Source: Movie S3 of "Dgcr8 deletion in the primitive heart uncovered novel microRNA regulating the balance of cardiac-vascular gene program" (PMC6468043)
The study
The authors delete Dgcr8, a gene needed to process microRNAs, in Mesp1-expressing cardiovascular progenitors of mouse embryos, and examine the early heart and its cardiomyocytes (CMs).

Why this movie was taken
It is the control recording for a comparison of calcium handling with Dgcr8 knockout CMs. Hearts from E9.5 mouse embryos were dissociated into very small clusters and cultured on matrigel-coated plates in a defined medium with bFGF. The frames are labelled "Fluo4 CM WT E9.5"; the paper calls the control genotype Dgcr8 loxP/loxP without Cre. Cells are loaded with Fluo-4 AM (green, brighter when cytosolic calcium rises). Single panel, widefield fluorescence, 20x objective. The printed clock (h:min:s) runs from 0 to about 65 s; the methods state 100 ms per frame, but the clock and frame count suggest about 0.23 s between distinct frames. A yellow scale bar is shown; its length is not given.

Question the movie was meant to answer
How does Fluo-4 fluorescence behave over time in control E9.5 heart cells, and where in the field?

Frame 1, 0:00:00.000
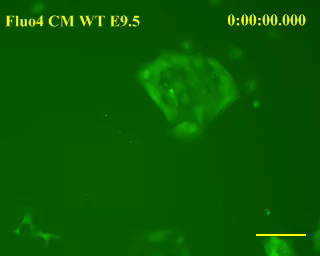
These are small pieces of E9.5 mouse heart, from the looping-tube stage, when the heart already beats. Embryonic cardiomyocytes at this age generally fire spontaneously: depolarisation opens L-type calcium channels, the still immature sarcoplasmic reticulum adds calcium through ryanodine receptors, and SERCA and the sodium-calcium exchanger clear it. Gap junctions pass the depolarisation between neighbours, so a coupled cluster should rise and fall together. Fluo-4 reports that cytosolic calcium, and this recording sets the normal pattern against which microRNA-deficient Dgcr8 knockout cells will be judged.

The main cluster has attached and spread on the matrigel, with a brighter border of elongated cells around a dimmer, flatter interior and a rounded lobe at one end. Other clusters lie at the field edge, along with scattered rounded cells and a thin, branched group that is probably non-myocyte. The main cluster glows only modestly above background, which would fit calcium near its resting level between beats, but one frame cannot establish the phase. Fluo-4 is not ratiometric, so the brighter border may reflect thicker cells or more dye rather than higher calcium, and the bright specks are probably dye trapped in organelles or dying cells. Only change over time will show which cells are active.

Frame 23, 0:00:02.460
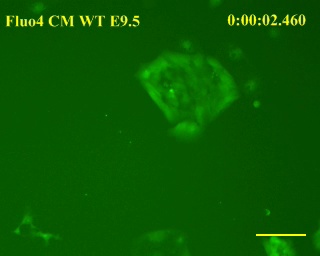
The main cluster fires one calcium transient and nearly recovers. Its Fluo-4 signal stays low until 0.9 s, is high across border, interior and rounded lobe at 1.0 s, peaks by 1.3 s, halves by about 1.65 s and then falls more slowly to near its starting level at 2.46 s. The modest glow at the start was therefore close to diastolic calcium. That the whole cluster lights within 0.1 s suggests cardiomyocytes joined by gap junctions; the lobe alone is slightly up at 0.9 s, so it may lead by less than that. The fast rise fits L-type entry plus sarcoplasmic reticulum release; the slower fall fits removal by SERCA and sodium-calcium exchange, slowed in appearance by dye unbinding.

The bright cluster near the scale bar fires earlier, at about 0.1 s, and is declining by 1.3 s, so the two pieces probably follow separate pacemakers. Its neighbour at the field edge also fires at the start and falls to half only by 2.2 s, and a small cell cut off by the opposite edge of the field flashes briefly at 0.2 and 2.4 s. The branched group and the other rounded cells show no transient, consistent with non-myocytes or quiescent cells. One beat cannot give a rate.

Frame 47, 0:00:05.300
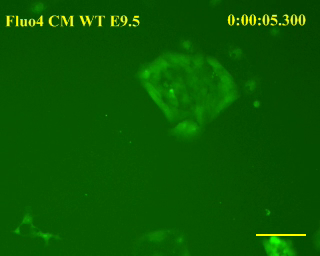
The main cluster fires a second whole-cluster calcium transient, so its activity repeats. Fluo-4 is still low at 3.26 s, high across border, interior and lobe by 3.36 s, then declines through 4.3 s to near diastolic level by 5.3 s. The two upstrokes are 2.4 s apart, about 25 beats per minute, though one interval cannot show regularity. The rise is mostly complete within 0.2 s and the fall takes well over one second, as expected if release is abrupt and clearance is pump-limited.

At 3.36 s many cells show bright rims around darker centres, which even out by 3.9 s. Cytosolic calcium probably rises first and then diffuses into the nuclei through their pores, although contraction shifting the focus could contribute.

The cluster by the scale bar now rises in the same window, having led last time, and stays high about twice as long as the main cluster. This changed phase supports separate pacemakers. One corner of it flashes alone near 5.0 s, after the rest has largely recovered, so part of that piece can fire without recruiting its neighbours. The branched group stays silent.

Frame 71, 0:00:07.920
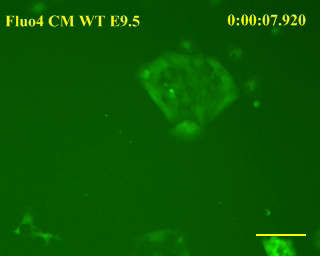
The main cluster fires a third transient, so its pacemaking looks regular: upstrokes at 0.95, 3.33 and 5.69 s put the cycle at just under 2.4 s, or 25 beats per minute. Calcium is clearly rising by 5.7 s, higher by 5.9 s, and back near diastolic level by about 7.5 s. Bright rims around dark centres return at 5.7 s and fill in by 6.16 s, which supports nuclear calcium lagging behind cytosolic calcium on each beat.

The rounded lobe fires slightly ahead. Caught mid-upstroke at 5.7 s, it has completed about three quarters of its rise, the interior about half and the border a third to under a half. It could hold the pacemaker, with gap junctions carrying excitation onward, and the lead must be short because no region is convincingly up 0.1 s earlier. At 7.92 s the whole cluster is still diastolic.

The cluster by the scale bar fires at about 6.5 s, now trailing by nearly a second. Its slower cycle of just over 3 s explains the drifting phase and strengthens the case for independent pacemakers; its corner adds an extra flash near 7.3 s. A small cell at the opposite field edge flashes at 6.7 s. The branched group stays silent.

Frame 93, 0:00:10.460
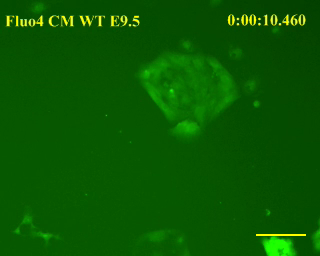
The main cluster completes a fourth beat and is starting a fifth, with the rounded lobe again leading. Fluo-4 is high throughout the cluster at 8.42 s, falls by 9.22 s and is near diastolic level at 10.06 s. At 10.46 s the lobe has made about a sixth of its rise while the interior has barely begun and the border is still diastolic; the cycle is 2.5 s. The same order, lobe then interior then border, appears at 8.02 s in the previous upstroke. This repeat strengthens the case that excitation starts in or near the lobe. The lobe was still at rest 0.1 s earlier, so its lead is only tens of milliseconds, a plausible conduction delay through coupled cells. Its thickness could make a small early rise easier to see but would not by itself produce an ordered spread.

The cluster by the scale bar fires at about 9.5 s and is falling by 10.46 s, keeping its cycle of just over 3 s. One corner brightens alone at 8.72 s and dims again first, so its local release failed to spread. Its neighbour at the field edge fires at 9.8 s, so a third piece is active on its own schedule. The branched group remains silent.

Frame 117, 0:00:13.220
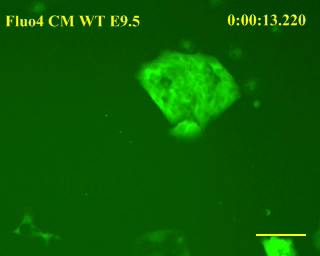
The main cluster finishes its fifth transient and fires a sixth, holding a cycle of about 2.4 s (25 beats per minute) over five intervals. Fluo-4 is high at 10.96 s, falls through 11.86 s, sits near diastolic level at 12.72 s and is high throughout by 13.22 s. Bright rims around darker centres return in this newest beat, whereas the 10.96 s signal is smoother, again fitting cytosolic calcium rising before nuclear calcium.

The rounded lobe shows no rise at 12.72 s, but caught in the upstroke at 13.02 s it is nearly at its peak while the border is only about halfway. Its lead is thus present again and too brief to appear in a diastolic view, which fits a pacemaker site coupled to the rest.

The cluster by the scale bar recovers and fires again at about 12.7 s. Its corner flashes at 11.75 s and has dimmed before the whole cluster fires nearly a second later, as happened after 8.72 s. This corner therefore seems to run faster than the piece it borders, with many of its releases failing to recruit it, rather than starting each beat. Its edge neighbour has dimmed and does not join this beat, suggesting an independent rhythm.

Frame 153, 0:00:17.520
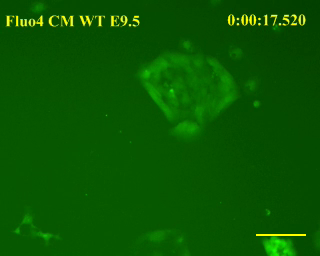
The main cluster completes its sixth beat and fires a seventh, still averaging about 2.4 s per cycle (near 25 beats per minute). Calcium is diastolic at 14.87-15.47 s and high throughout the cluster by 15.67 s. Fluo-4 loses much of its rise within about 0.6 s of the upstroke, then fades slowly to near its starting level by 17.52 s. This two-phase recovery probably reflects strong pump and exchanger activity while calcium is high, slowing as calcium falls, with calcium released from buffers and the dye prolonging the tail.

The rounded lobe shows no rise at 15.47 s, and 0.2 s later every region is already near its peak, so this beat neither supports nor weakens its brief lead.

The cluster by the scale bar fires at 16.0 s, peaks near 16.6 s and is still recovering at 17.52 s. Its latest interval is 3.3 s, slightly longer than its earlier 3.0-3.2 s. Its corner adds a separate flash near 14.1 s, on the falling phase of the previous beat. A small cell at the opposite field edge flashes at 16.3 s after about 10 s of silence, so its activity is irregular. The branched group stays silent.

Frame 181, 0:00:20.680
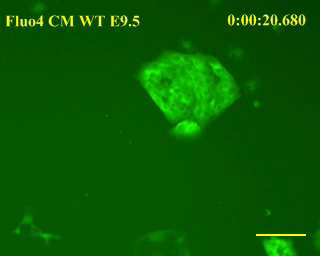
The main cluster fires its eighth and ninth beats, keeping a cycle of roughly 2.5 s. Calcium has risen by 18.12 s, falls through 19.08 s, returns near diastolic level by 20.08 s and is high again by 20.68 s. Both early phases show bright rims around dark centres, which even out across much of the cluster by 18.52 s, again fitting delayed nuclear calcium. In both, the lobe is furthest through its rise, the interior next and the border last, repeating the spread seen earlier.

Recovery differs within the cluster. By 18.52 s the lobe and parts of the interior are already dimming while the border has brightened further. Earlier firing explains part of this, but it amounts to tens of milliseconds, whereas the interior falls to half about 0.2-0.3 s sooner than the border. Interior cells may clear calcium faster or carry shorter action potentials, though contraction shifting the focus could contribute.

The cluster by the scale bar brightens at its usual corner at 18.9 s and throughout from 19.2 s. This time the corner does run straight into the full beat, so it may sometimes trigger it. Its edge neighbour instead fires at 17.8 s, supporting a separate rhythm.

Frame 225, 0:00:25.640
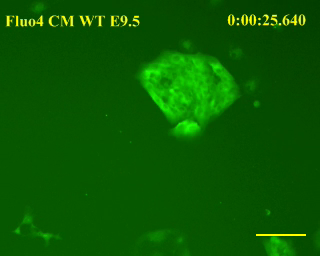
The main cluster fires its tenth beat and begins its eleventh, with almost no change in rhythm. Early phases at 20.68, 23.19 and 25.64 s put successive cycles near 2.5 s (about 24 beats per minute), as expected of a steady pacemaker. Fluo-4 is diastolic at 25.54 s and well up throughout by 25.64 s, so excitation crosses the whole cluster within 0.1 s, consistent with good gap-junction coupling. At 25.64 s the lobe is near its peak while the border is only just past halfway, and the same order holds at 23.19 s, so the lobe's lead is real but lasts only tens of milliseconds.

Bright rims around dark centres return in both early phases and have evened out by 23.59 s. At that moment the lobe and parts of the interior are dimming while the border is brighter, repeating the previous regional difference. This recurrence suggests a fixed local property, such as faster clearance or a shorter action potential, though contraction shifting the focus would also recur each beat.

The cluster by the scale bar fires at 22.6 s, is very bright at 23.19 s and low by 25.64 s, keeping its separate cycle of about 3.4 s. Its corner flashes alone at 24.5 s without recruiting the rest, and the small cell at the opposite field edge flashes near the same time.

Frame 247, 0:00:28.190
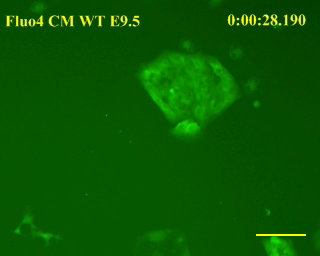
The main cluster finishes its eleventh beat and is caught partway up its twelfth. Calcium is near diastolic level by 27.39 s and still low at 28.09 s. By 28.19 s Fluo-4 has risen moderately across the cluster, with bright rims around dark centres, as expected before calcium has filled the nuclei. This phase is earlier in the upstroke than at 25.64 s, so the cycle is about 2.6 s.

The lobe is well ahead in this early phase: it has made half of its rise, the interior a third and the border a quarter or less. With the whole cluster at rest 0.1 s before, the lead must be shorter than that, as expected if excitation starts in or near the lobe and conducts onward. The lobe also dims early, with parts of the interior, at 26.14 s, repeating the regional difference in recovery.

The cluster by the scale bar fires at 25.9 s, peaks near 26.4 s and is only slightly elevated at 28.19 s. It stays high about twice as long as the main cluster, but its final fall is no slower, so a longer plateau, perhaps a longer action potential, fits better than weak calcium removal. Its corner flashes alone at 27.4 s. A small cell at the opposite field edge flashes near 28.0 s; the branched group stays silent.

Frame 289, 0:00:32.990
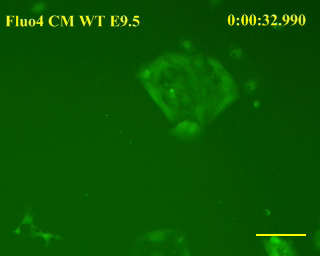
The main cluster recovers from its twelfth beat and fires a thirteenth, keeping its cycle between 2.3 and 2.7 s. Calcium is diastolic at 30.45 s and high throughout by 30.85 s. Fluo-4 has fallen substantially by 31.35 s, then fades slowly to near baseline by about 32.4-32.7 s. The interior and lobe again dim before the border, at 31.15 s, so this regional difference is reproducible, though its cause is still open.

Caught in the upstroke at 30.55 s, the lobe is again ahead of the interior and the interior ahead of the border. Between 32.4 and 33.0 s the lobe drifts up by only about 5% of a beat while the rest decays. A slow pre-beat calcium rise, such as the local sarcoplasmic reticulum releases of sinoatrial cells, would look like this, but the change is small and no such ramp precedes most earlier beats, so it is weak evidence.

The cluster by the scale bar fires at 29.6 s and decays after 31 s, out of step with the main cluster as before; its corner flashes alone near 29.2 s and again at 32.3 s. Its edge neighbour fires at 29.2 s, about 11 s after its last transient, and has a much longer one. The branched group stays silent.

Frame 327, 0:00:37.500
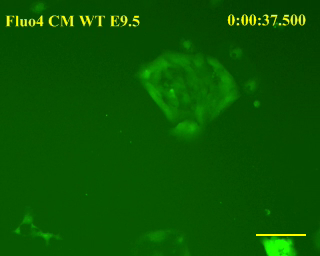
The main cluster fires two whole-cluster transients, with upstrokes at 33.1 and 35.7 s, so its steady cycle of about 2.5-2.6 s continues. Before the second, calcium is diastolic at 35.34 s; it is high throughout by 35.74 s, already falling by 36.3 s and near baseline by 37.2-37.5 s.

At 35.74 s the rims around dark centres return. By 35.9 s the border has brightened and evened out, while patches of the interior, including one beside the lobe, have already darkened. Calcium clearance or the length of the calcium influx therefore probably differs locally, although contraction could still shift thin areas out of focus.

The lobe shows no rise at 35.64 s but is near its peak at 35.74 s, when the border is only just past halfway. A long pre-beat calcium rise is therefore not a consistent feature; the lead is brief and repeats in its order, lobe, interior, border.

The cluster by the scale bar fires at 33.5 s and again at 37.1 s and is still very bright at 37.5 s, its separate cycle now 3.6-3.8 s against just over 3 s at first. Its corner flashes alone at 35.6 s. The branched group stays silent.

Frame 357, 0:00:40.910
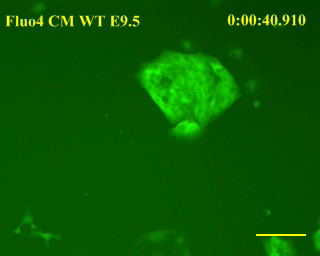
The main cluster fires one beat and starts another, and its pacemaker may be slowing slightly. The last six cycles, between early phases at 25.64 and 40.91 s, average about 2.55 s, against about 2.4 s over the first beats. Cooling, illumination or the calcium-buffering dye could cause such a drift.

Fluo-4 is high at 38.45 s, has fallen substantially by 39.15 s and stays near diastolic level from about 40.05 to 40.71 s. Calcium is then high throughout by 40.91 s. Parts of the interior again dim before the border, at 38.85 s.

The lobe shows no rise at 40.61 s. At 40.81 s it has made nearly a third of its rise, the interior a fifth and the border about a tenth, and 0.1 s later it shows bright rims and darker centres like the rest. That is again a lead of tens of milliseconds, spreading in the same order.

The scale-bar cluster falls from its earlier beat through 38.6 s and is at rest by 40.6 s, apart from its corner, which flashes alone near 39.9 s. Its edge neighbour fires at about 40.0 s, just after that flash but well before the rest of the scale-bar cluster has moved, consistent with separate activity. The branched group stays silent.

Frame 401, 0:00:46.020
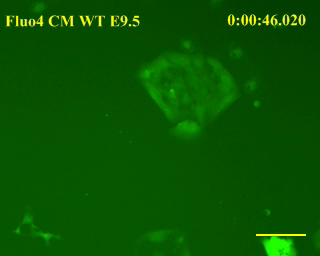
The main cluster fires one full beat and ends in diastole, and the timing supports a slight slowing of its pacemaker. Calcium is in a similar early phase at 40.91 and 43.47 s, with bright rims around dark centres. Yet 2.55 s later, at 46.02 s, no upstroke has begun, and the lobe shows no early rise. This cycle therefore exceeds 2.55 s, against about 2.4 s early on.

By 43.77 s the rims have largely evened out, while the interior beside the lobe is already dimming. Fluo-4 falls markedly by 44.07-44.37 s and is near baseline by about 45.1 s, so clearance shows no slowing alongside the rhythm.

The scale-bar cluster fires at 41.1 and 45.5 s, an interval of more than 4 s, so its rhythm slows far more than the main cluster's. Its transients are lengthening too, staying above half height for about 1.7 s against 1.3 s at first. Its corner flashes at 44.2 s and dims again before the whole fires over a second later, another local release that fails to spread. Its edge neighbour stays high from its earlier firing until about 42.6 s and then decays through the main cluster's beat without responding.

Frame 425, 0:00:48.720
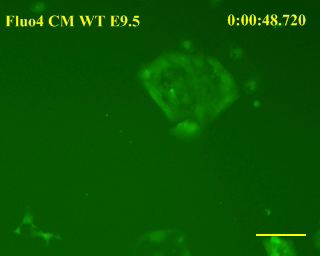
The main cluster fires one beat and returns to diastole. Its upstroke comes at 46.1 s, and calcium is high throughout by 46.42 s, when the rims have already evened out and the interior beside the lobe is dimming. That puts the last cycle at 2.7 s, supporting a slight slowing. Fluo-4 falls clearly by 46.87 s and then more slowly to near baseline by 48.27 s, the usual two-phase recovery.

In the upstroke at 46.12 s the lobe is nearly at its peak, the interior close behind and the border only a little past halfway, the same order as before. One frame earlier, at 46.02 s, no region had risen. The lobe's lead is thus regular but brief, and whether it can be seen depends on when the upstroke is sampled. At 48.72 s the lobe is up by a few percent of a beat while the rest stays low, possibly the very start of the next beat.

The scale-bar cluster stays very bright to 46.42 s, falls to half by 47.1 s and is near rest by 48.3-48.7 s, with another flash of its corner alone at 47.6 s. The branched group stays silent.

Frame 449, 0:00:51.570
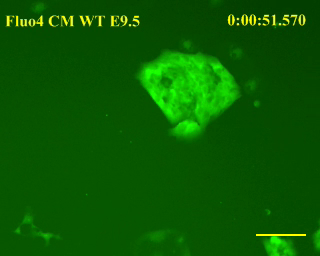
The main cluster fires two more whole-cluster transients, with cycles of 2.8 and then 2.5 s. Calcium is high and already evened out at 49.22 s, falls substantially by 49.62 s, fades to near baseline by 51.07 s, then is back in a similar phase at 51.57 s. The pacemaker therefore varies by a tenth of a second or two from beat to beat, as might arise from spontaneous firing in a small cell group. That variation sits on the slower drift: even this shorter cycle is longer than the first few, which were just under 2.4 s.

The lobe leads both upstrokes. At 48.82 s it has made nearly a third of its rise and at 51.27 s over a third, about twice as far as the interior and three to four times as far as the far border. No region is clearly up at 51.07 s, so the lead remains well under 0.2 s.

The scale-bar cluster fires at 49.4 s, 4 s after its last beat, which supports its slower recent rhythm. Its corner fires at 48.9 s and partly dims before the whole follows, so it may or may not have triggered it. Its edge neighbour fires at 50.3 s, after the scale-bar cluster. Having failed to follow earlier beats, it probably coincides here by chance, though weak, intermittent coupling is possible. The branched group stays silent.

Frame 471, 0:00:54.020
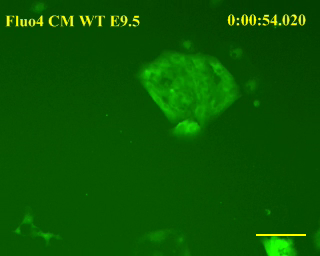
The main cluster recovers from one beat and is caught early in the next, with its lobe clearly ahead. Calcium falls steeply by 51.97 s, then slowly to near diastolic level by 53.2-53.5 s. At 54.02 s the lobe has made over half of its rise, the interior about a third and the border a quarter, with faint rims around dark centres. The lobe is no brighter than the border in diastole at 53.52 s, so thickness alone explains its lead poorly. Earlier firing is more likely, and since the cluster was at rest 0.1 s before, the lead is tens of milliseconds. The lobe becomes a stronger candidate pacemaker. The cycle is 2.7 s, at the long end of those seen so far.

The scale-bar cluster's corner flashes alone at 53.0 s and has largely dimmed before the whole cluster fires at 53.9 s, 4.4 s after its last beat. Corner and body therefore follow different rhythms again. Its edge neighbour remains high until about 53.2 s, outlasting both other clusters' transients, and keeps decaying while the scale-bar cluster fires, which weakens the coupling idea. The branched group stays silent.

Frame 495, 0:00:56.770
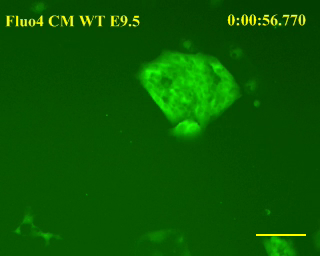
The main cluster completes one beat and starts the next, and its lobe runs ahead through both the rise and the fall of the first. Fluo-4 is already bright in the lobe at 54.02 s, but by 54.42 s the border has caught up and is as bright or brighter, and by 54.92 s the lobe is clearly dimming. Earlier firing accounts for only part of this: the lead is tens of milliseconds, while the lobe stays above half height for about 0.7 s and the border for 0.8 s. The interior beside the lobe is briefer still, near 0.5 s. The border therefore holds calcium longer, through slower clearance or a longer action potential, though contraction shifting the focus could exaggerate the difference.

Calcium is near diastolic level by 55.9-56.4 s. At 56.67 s the lobe has made about a fifth of its rise and the border almost none; by 56.77 s calcium is high throughout, with rims around dark centres, giving a cycle of 2.7 s.

The scale-bar cluster stays very bright until about 55.5 s, its corner adding a late flash, then decays. Its edge neighbour finishes a slow decay and the branched group remains quiet.

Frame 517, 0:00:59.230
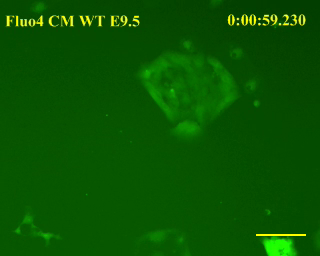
The main cluster completes one calcium transient and is back in diastole, with its next upstroke not yet begun 2.46 s after a clearly early phase, so this cycle is again longer than 2.5 s. Calcium remains high in the border and lobe at 57.23 s while interior patches beside the lobe are already dark. Fluo-4 falls markedly by 57.53-58.03 s, then only slowly through 59.23 s, the usual pump-limited tail. The lobe shows no convincing rise at the end.

The scale-bar cluster partly brightens by 58.43 s and is very bright throughout by 58.83-59.23 s. Its interval is now about 4.7 s, after roughly 3 s early on and 4 s recently, so its pacemaker slows by about half while the main cluster's lengthens by only about a tenth. Its transients have lengthened in parallel, from about 1.3 to nearly 2 s at half height, which would delay the next firing if the action potential is also longer; illumination or dye loading could affect this piece more. Its corner flashes alone at 57.2 s. The small cell at the opposite field edge flashes at 59.2 s after about 30 s of silence, and the branched group stays silent.

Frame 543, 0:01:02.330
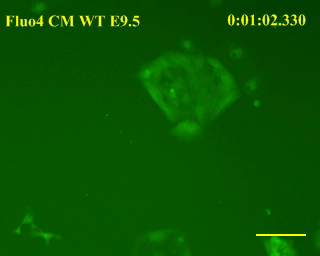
The main cluster fires one whole-cluster transient and stays in diastole to the end. Its upstroke comes at 59.7 s, 3.0 s after the last, the longest cycle so far. Calcium is high throughout by 59.78 s, with some rims around dark centres remaining. It has already fallen by 60.38 s, when interior patches beside the lobe are dark and the border still bright, then fades slowly to near baseline by about 61.9 s.

No new upstroke has begun by 62.33 s, so this cycle also exceeds 2.55 s. Cycles average about 2.45 s over the first eight, 2.5 s over the next eight and 2.7 s since, so the pacemaker slows progressively beneath its beat-to-beat variation. Dye buffering, illumination or cooling could each contribute. The lobe shows no rise at either diastolic end.

The scale-bar cluster holds high calcium to about 60.4 s, nearly 2 s after it fired, and is back near rest by 62.33 s. Its transient is much longer than the main cluster's because it stays high for longer, not because its final fall is slower. The branched group remains silent.

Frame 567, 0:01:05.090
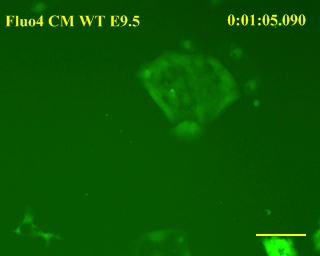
The main cluster fires its last recorded calcium transient, and its timing strengthens the case that its pacemaker is slowing. The upstroke comes at 62.4 s, so the last two cycles are 3.0 and 2.7 s, against about 2.4 s early on. At 62.43 s the lobe has made three quarters of its rise, the interior over half and the border about 40%, the same order as in earlier upstrokes. Calcium is high throughout by 62.83 s, when interior patches beside the lobe are already darkening. It falls markedly by 63.23-63.69 s and is near baseline by about 64.6 s. Clearance is therefore not slower, so the change probably lies in how soon pacemaker cells reach threshold. The lobe shows no convincing rise at 65.09 s.

The scale-bar cluster fires at about 63.65 s, 5.1 s after its last beat, and stays very bright to the end, confirming its slower rhythm and prolonged transient. Its edge neighbour fires at 64.6 s, a second after it and some 14 s after its own last transient, which favours independent activity. The branched group never fires, consistent with non-myocytes.

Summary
These E9.5 heart clusters contain spontaneously active, probably gap-junction-coupled cardiomyocytes. Depolarisation likely admits calcium through L-type channels, aided by sarcoplasmic reticulum release, which mouse hearts need for beating only once looped and turned [PMC5059139]; SERCA and sodium-calcium exchange then clear it. Neither molecules nor voltage were measured.

The main cluster fires 25 whole-cluster transients between 0.95 and 62.4 s, averaging 2.56 s per cycle (23-24 per minute). Fluo-4 rises within 0.2-0.4 s, stays above half height for about 0.65 s, then fades to near baseline over one to two seconds, with little change in peak brightness. Cycles lengthen gradually from about 2.4 to 2.7 s (longest 3.0 s), with a scatter of about 0.1 s, while the transient itself does not lengthen.

The scale-bar cluster follows a separate pacemaker, firing 18 times with intervals lengthening from about 3 to 5 s and transients from 1.3 to nearly 2 s. One corner of it flashes additionally on its own, every 1-2 s. Its edge neighbour fires seven long transients 8-14 s apart, and a small cell at the opposite edge flashes irregularly. The branched group never fires.

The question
The movie answers this clearly for the main cluster. Fluo-4 repeatedly rises and falls across its border, interior and lobe: diastolic at 0 s, high at 13.22 s, nearly diastolic at 32.99 s, high at 51.57 s and diastolic at 65.09 s. The whole cluster rises within 0.1 s, in the order lobe, interior, border.

Other pieces at the field edge are active out of step (scale-bar cluster bright at 13.22 and 65.09 s), whereas the branched group and the scattered rounded cells stay silent. Conduction is only just resolved at 0.1 s per frame, and the scale-bar cluster saturates at its peaks. Fluo-4 gives no absolute calcium, and this control alone says nothing about Dgcr8 loss.

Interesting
1. The lobe leads nearly every upstroke, by tens of milliseconds over the border, and may hold the pacemaker. It shows best when an upstroke is caught early (10.46, 28.19, 40.81, 54.02 s); views showing no lead fall before the upstroke. Confidence in the order is high, in pacemaking moderate. Fast voltage imaging, cutting or ablating the lobe, and Hcn4 staining would test this.

2. The scale-bar cluster's corner fires on its own faster rhythm, and most of its flashes (8.7, 11.7, 24.5, 44.2 s) die out without recruiting the rest. Weak coupling is likely; the body being refractory would explain some. Dye transfer or connexin staining at that border, and stimulation of the corner, would test it.

3. Bright rims surround dark centres early in beats; the centres rise about 25 ms later and stay high about 0.1 s longer. This fits delayed nuclear calcium, whose rise and decay are both prolonged in human stem-cell-derived ventricular cardiomyocytes [PMC6466844]. Interior patches also recover 0.2-0.3 s before the border, through faster clearance, shorter action potentials or contraction shifting focus. Confocal imaging with a nuclear marker, a calcium-insensitive reference dye and blebbistatin would separate these; SERCA inhibition would test clearance.

